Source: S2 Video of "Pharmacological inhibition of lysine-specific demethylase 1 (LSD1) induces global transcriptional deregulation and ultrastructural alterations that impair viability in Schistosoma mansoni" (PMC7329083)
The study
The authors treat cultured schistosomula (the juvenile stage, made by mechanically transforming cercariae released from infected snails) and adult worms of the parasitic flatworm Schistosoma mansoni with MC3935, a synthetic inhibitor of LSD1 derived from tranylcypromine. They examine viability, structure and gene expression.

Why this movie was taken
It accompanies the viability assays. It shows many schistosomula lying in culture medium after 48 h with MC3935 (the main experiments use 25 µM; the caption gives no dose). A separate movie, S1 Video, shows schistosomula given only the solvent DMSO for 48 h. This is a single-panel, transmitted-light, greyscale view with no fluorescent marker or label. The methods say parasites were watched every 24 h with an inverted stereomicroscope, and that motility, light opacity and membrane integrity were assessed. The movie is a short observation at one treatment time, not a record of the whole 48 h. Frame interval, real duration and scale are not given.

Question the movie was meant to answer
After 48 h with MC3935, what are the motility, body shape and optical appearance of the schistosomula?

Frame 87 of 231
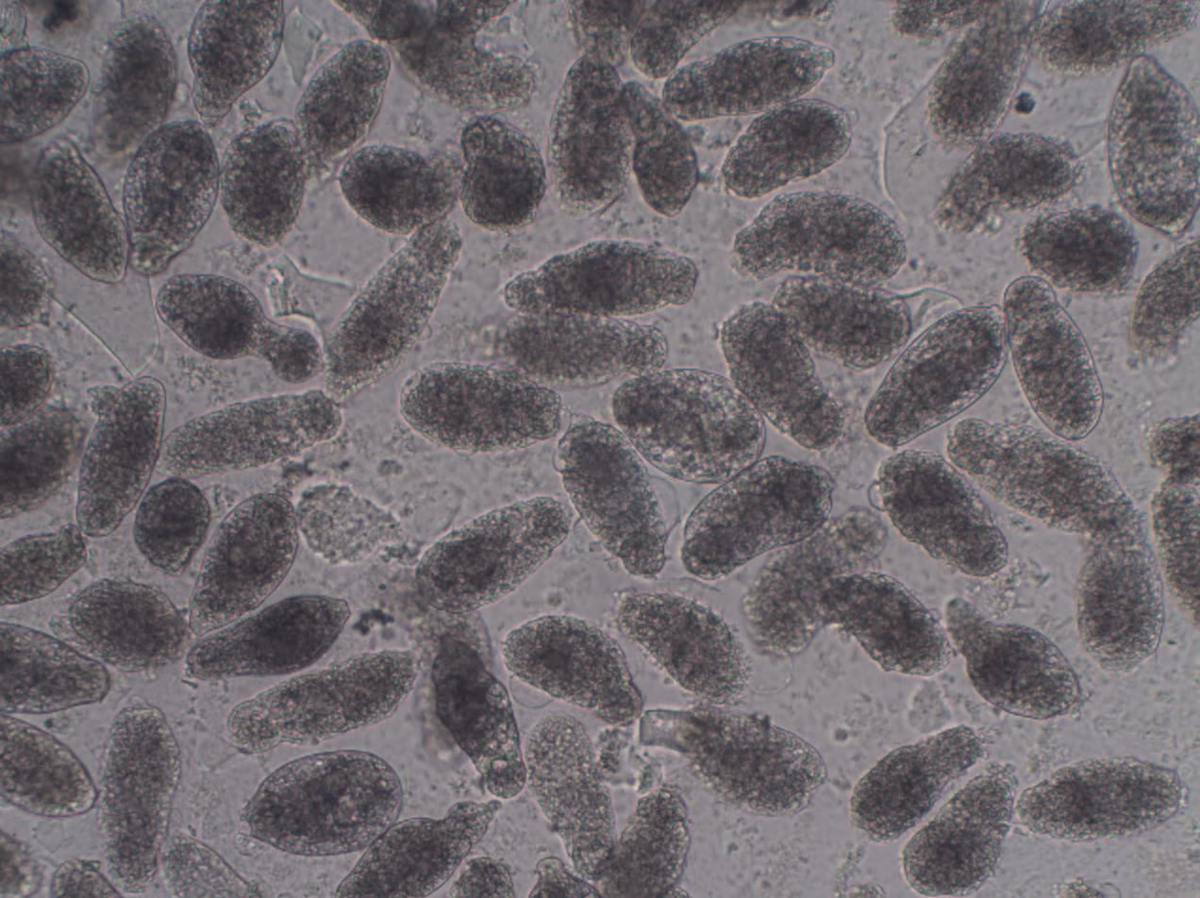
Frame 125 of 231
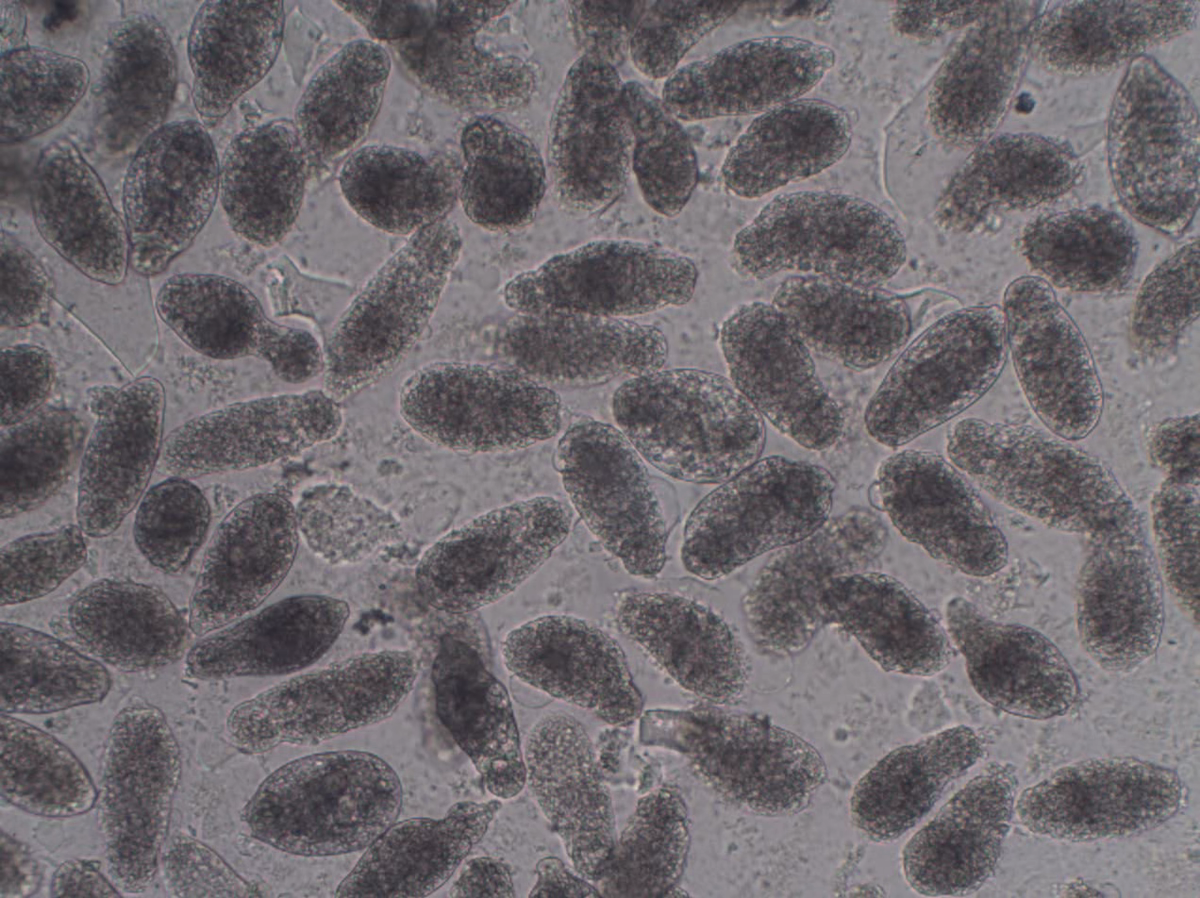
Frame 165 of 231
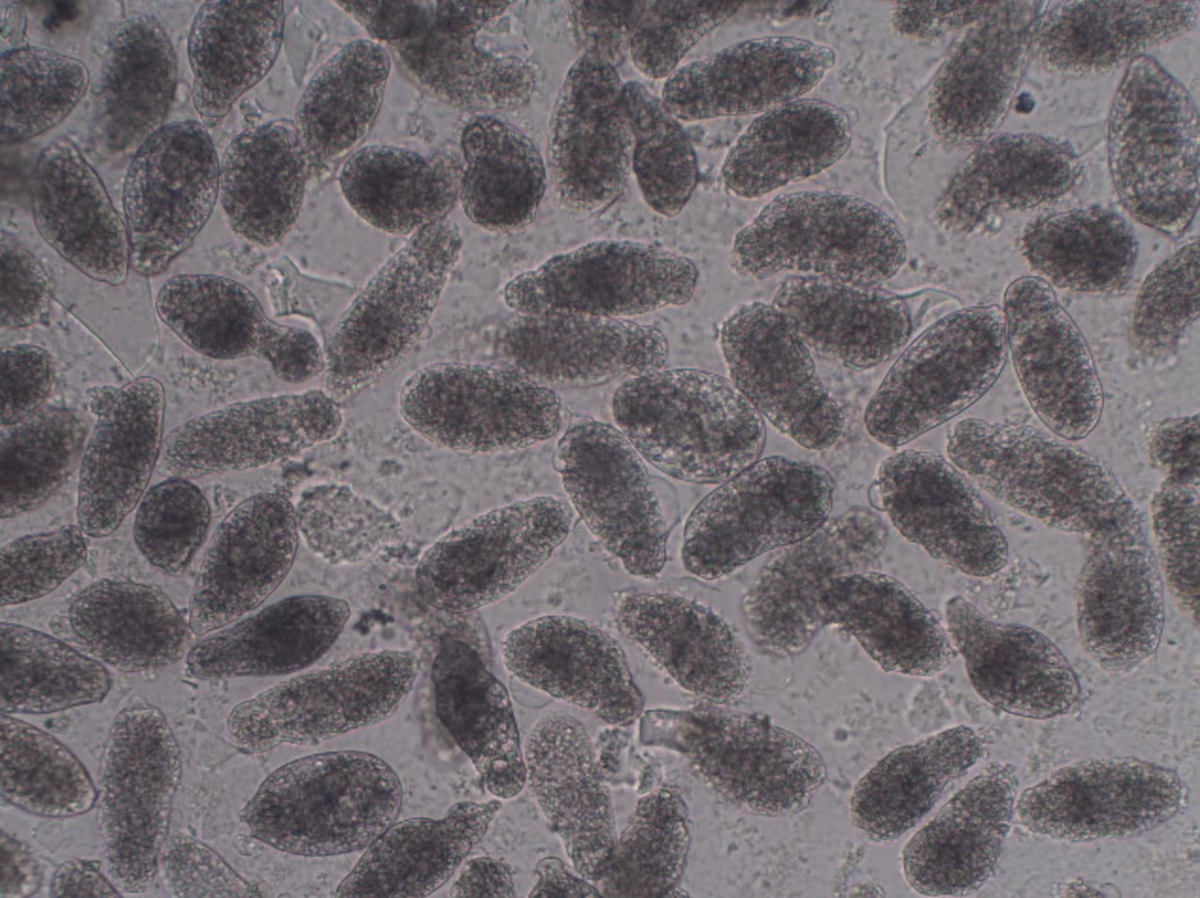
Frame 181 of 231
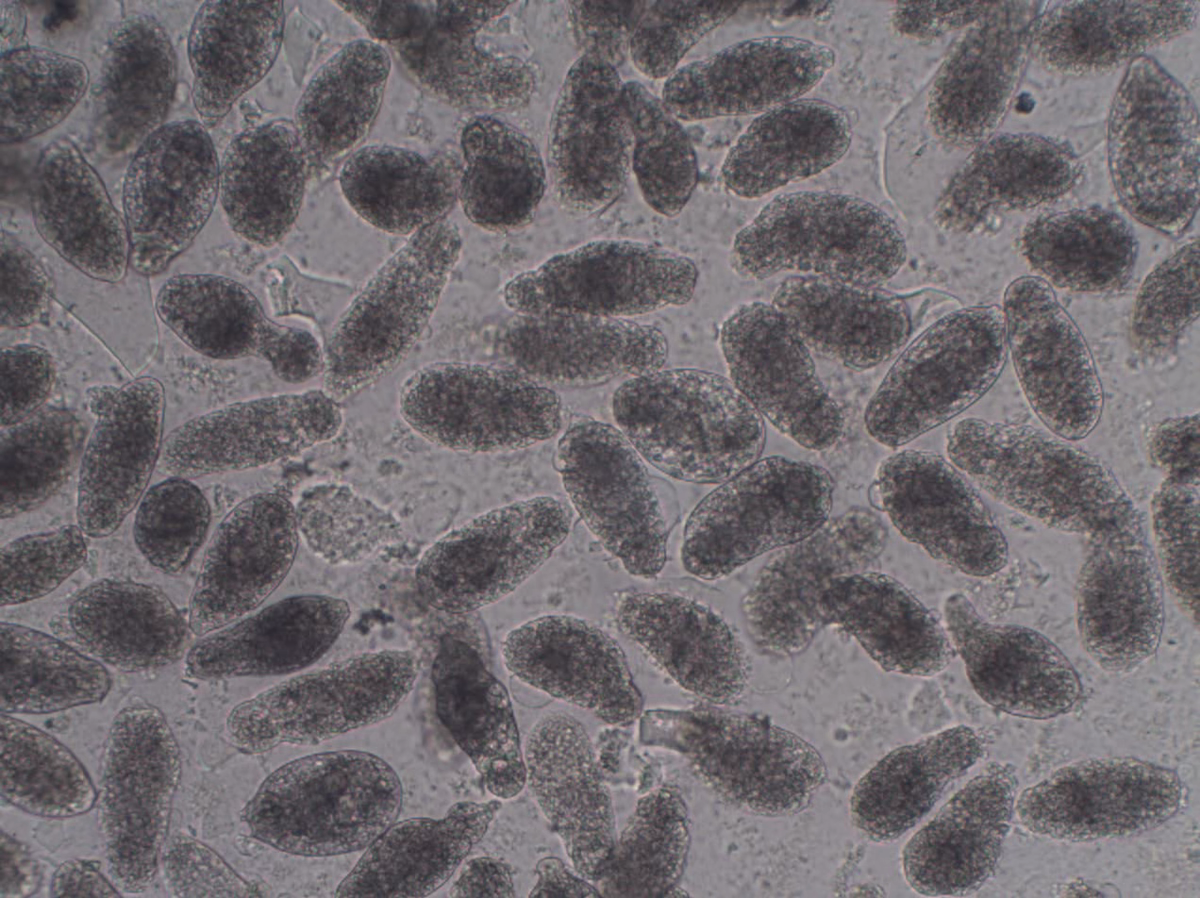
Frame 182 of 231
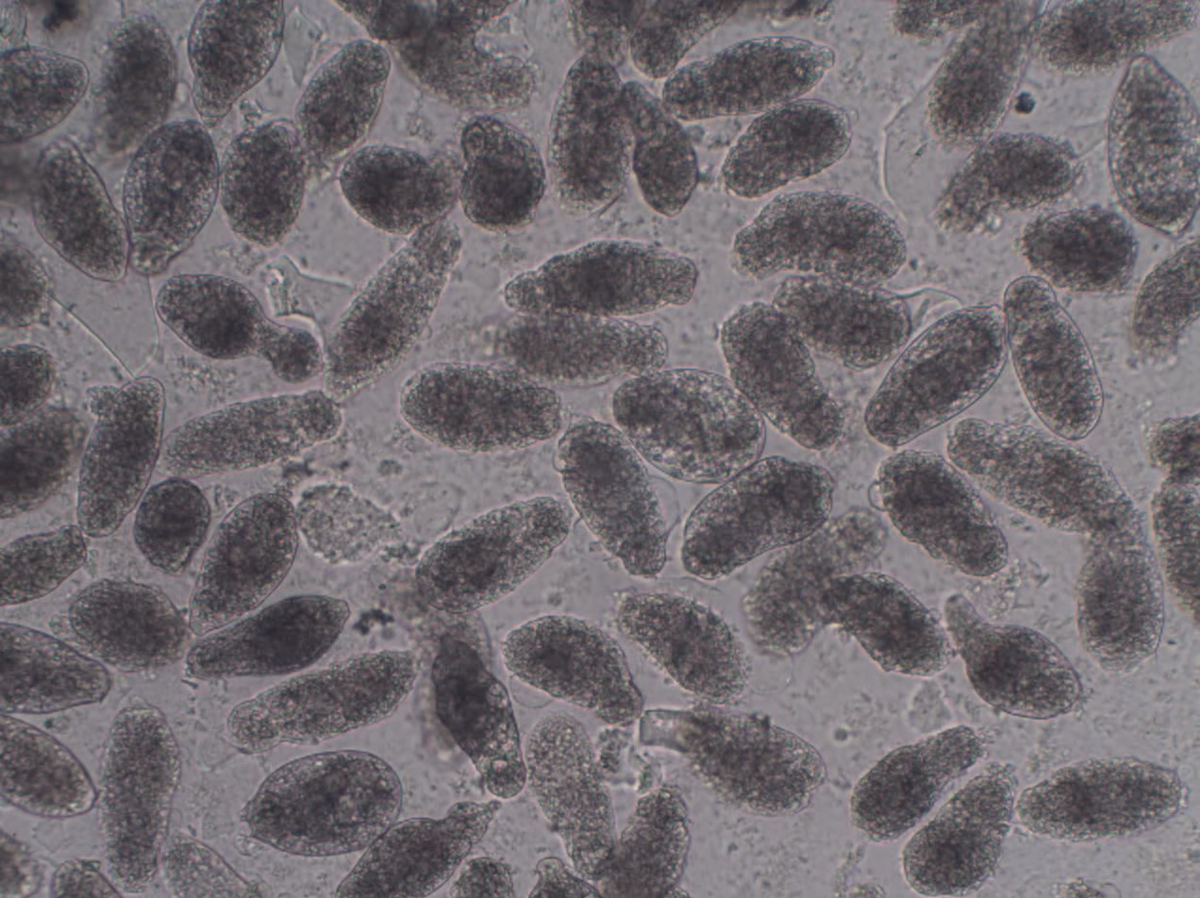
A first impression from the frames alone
Neck squeeze and tip retraction can occur separately in the same worm. Notes and kymograph show three quick retractions, near frames 50, 100 and 211. The second and third follow a clear neck narrowing (about frames 88-100 and 201-209). The one near frame 50 has no comparable narrow phase before it, only a slow forward creep. The narrowing near frame 181 eases off without a quick retraction. So each component appears at least once without the other. The body wall's circular and longitudinal muscles are the known antagonists in these larvae. My inference is that the coupling between them has become unreliable while each still works, which would point to control rather than contractile failure. An untreated worm might show the same looseness, so the drug link is a guess.

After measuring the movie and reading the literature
One drug-treated worm's neck squeezes and tip retractions
One flatworm larva that still moves after 48 h of drug squeezes its neck and pulls back its tip in movements that mostly go together; one deep squeeze of three is not followed by a quick pull-back, but this is a single worm and a rough count in solvent-treated larvae shows no detectable difference.

After two days with MC3935 almost every larva in this field is dark, rounded and still, but one tapered larva at the lower right keeps moving its finger-like end. The first reader saw it squeeze its neck and snap back its tip, and thought each could happen alone.

The movements are real. Three retractions shorten the tip by 10.75, 6.5 and 8.25 pixels, against tracking noise of 0.15 pixels, while static fields shift by no more than 0.16 pixels. Three deep neck squeezes occur; two are followed by a fast retraction, and the one at frame 181 is not. There the tip returns only 2 pixels, slowly. Before the frame-50 retraction there is no comparable squeeze. A faint narrowing at frames 43-47, 13-18% of full size, may be a weak version, but its pattern matches only the first squeeze moderately (correlation 0.40, against 0.22 and 0.16 for the others). So the exceptions stand at one squeeze of three and one retraction of three, both with weak rather than absent partners.

Overall, tip and neck oppose each other without delay (correlation -0.78 for short-term changes), as expected from opposing muscles in a body of near-constant volume (inference).

The drug link needs a control, and this is the weakest part. One treated worm can be measured, frame intervals are unknown, and outlines of the DMSO larvae are imperfect. After a check by eye I dropped one DMSO worm whose outline jumped. In the four left, 4 of 7 squeezes were followed by a quick shortening, against 2 of 3 in the treated worm. The figure depends on thresholds: a gentler retraction criterion gives 13 of 17 in DMSO, a stricter one 3 of 17. My earlier two-ended count made DMSO worms look looser than they are and is withdrawn. There is thus no detectable difference, but equality is not shown.

The paper calls S2 nearly wholly immobile; its viability curve still shows about 46% of signal at 48 h, so a few movers are unsurprising. Its micrographs show damaged circular and longitudinal muscle, so damage is at least as good a cause as failed control, and neither is tested here. That larvae lengthen by circular and shorten by longitudinal contraction, and that rounded larvae can retain small end twitches, is published (PMC3894222). I read this as ordinary residual movement in one worm.

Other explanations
1. Drug-loosened coupling between working muscle layers (first reader's reading): about 7%. For: 1 of 3 deep squeezes has no fast retraction; 1 of 3 retractions has no comparable squeeze; at a 3% threshold DMSO larvae look tighter (13 of 17). Against: r about -0.76 within the worm; unfollowed squeezes in DMSO (3 of 7). Untested: any nerve or muscle cause.

2. Uneven contractile damage: about 10%. For: the paper's electron microscopy shows lost and loosened circular and longitudinal layers at 48 h, 25 µM. Against: this worm still makes both movements; the sections are of other worms and the movie dose is not stated.

3. Bump, focus, flow or codec: about 3%. Against: static fields move no more than 0.16 px, sharpness is steady, the background change at frame 99 is far smaller than the worm's. Contact with the neighbour on the left may hold that neck edge still: nearly all width change is on the other edge.

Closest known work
Nearest: PMC3894222 (opened at passages). Schistosomula move by repeated shortening (longitudinal muscle) and elongation (circular muscle); Sm5HTR RNAi larvae are round, cannot elongate fully, and show minor twitching of head and tail. Same: the two antagonist movements, and small end movements in rounded larvae. Differs: receptor knockdown, not an LSD1 inhibitor; no squeeze-to-retraction timing within a worm in the passages read. Left as new: only a frame-by-frame trace of one MC3935 worm, without an established drug effect.

PMC4055736 (opened at passages): cholinergic inhibition of larval motility; overall motility only in the passages read.
PMC3471343 (opened at passages): elongation/contraction cycles and shape descriptors in drug screens; no neck or tip analysis there.
PMC7284125 (opened at passages): dark granulation without contraction/relaxation cycles scored as death.

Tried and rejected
First crop missed the tip. Discarded trackers: r3, perpendicular lines s = 10, 22, 28 that jumped between edges, the rear tracker (template correlation down to 0.36), and the flat control edge, replaced by field registration. First DMSO segmentation merged nearly all worms; marker-based version usable for isolated left-hand worms only. Two-ended DMSO tally withdrawn for a single-end count with threshold sweep and shift null. DMSO worm 16 rejected after viewing; worms 7, 11, 13 left out of the count (no opposing width, or merged/jumping outlines). Stage bump, focus and codec jump tested and rejected.

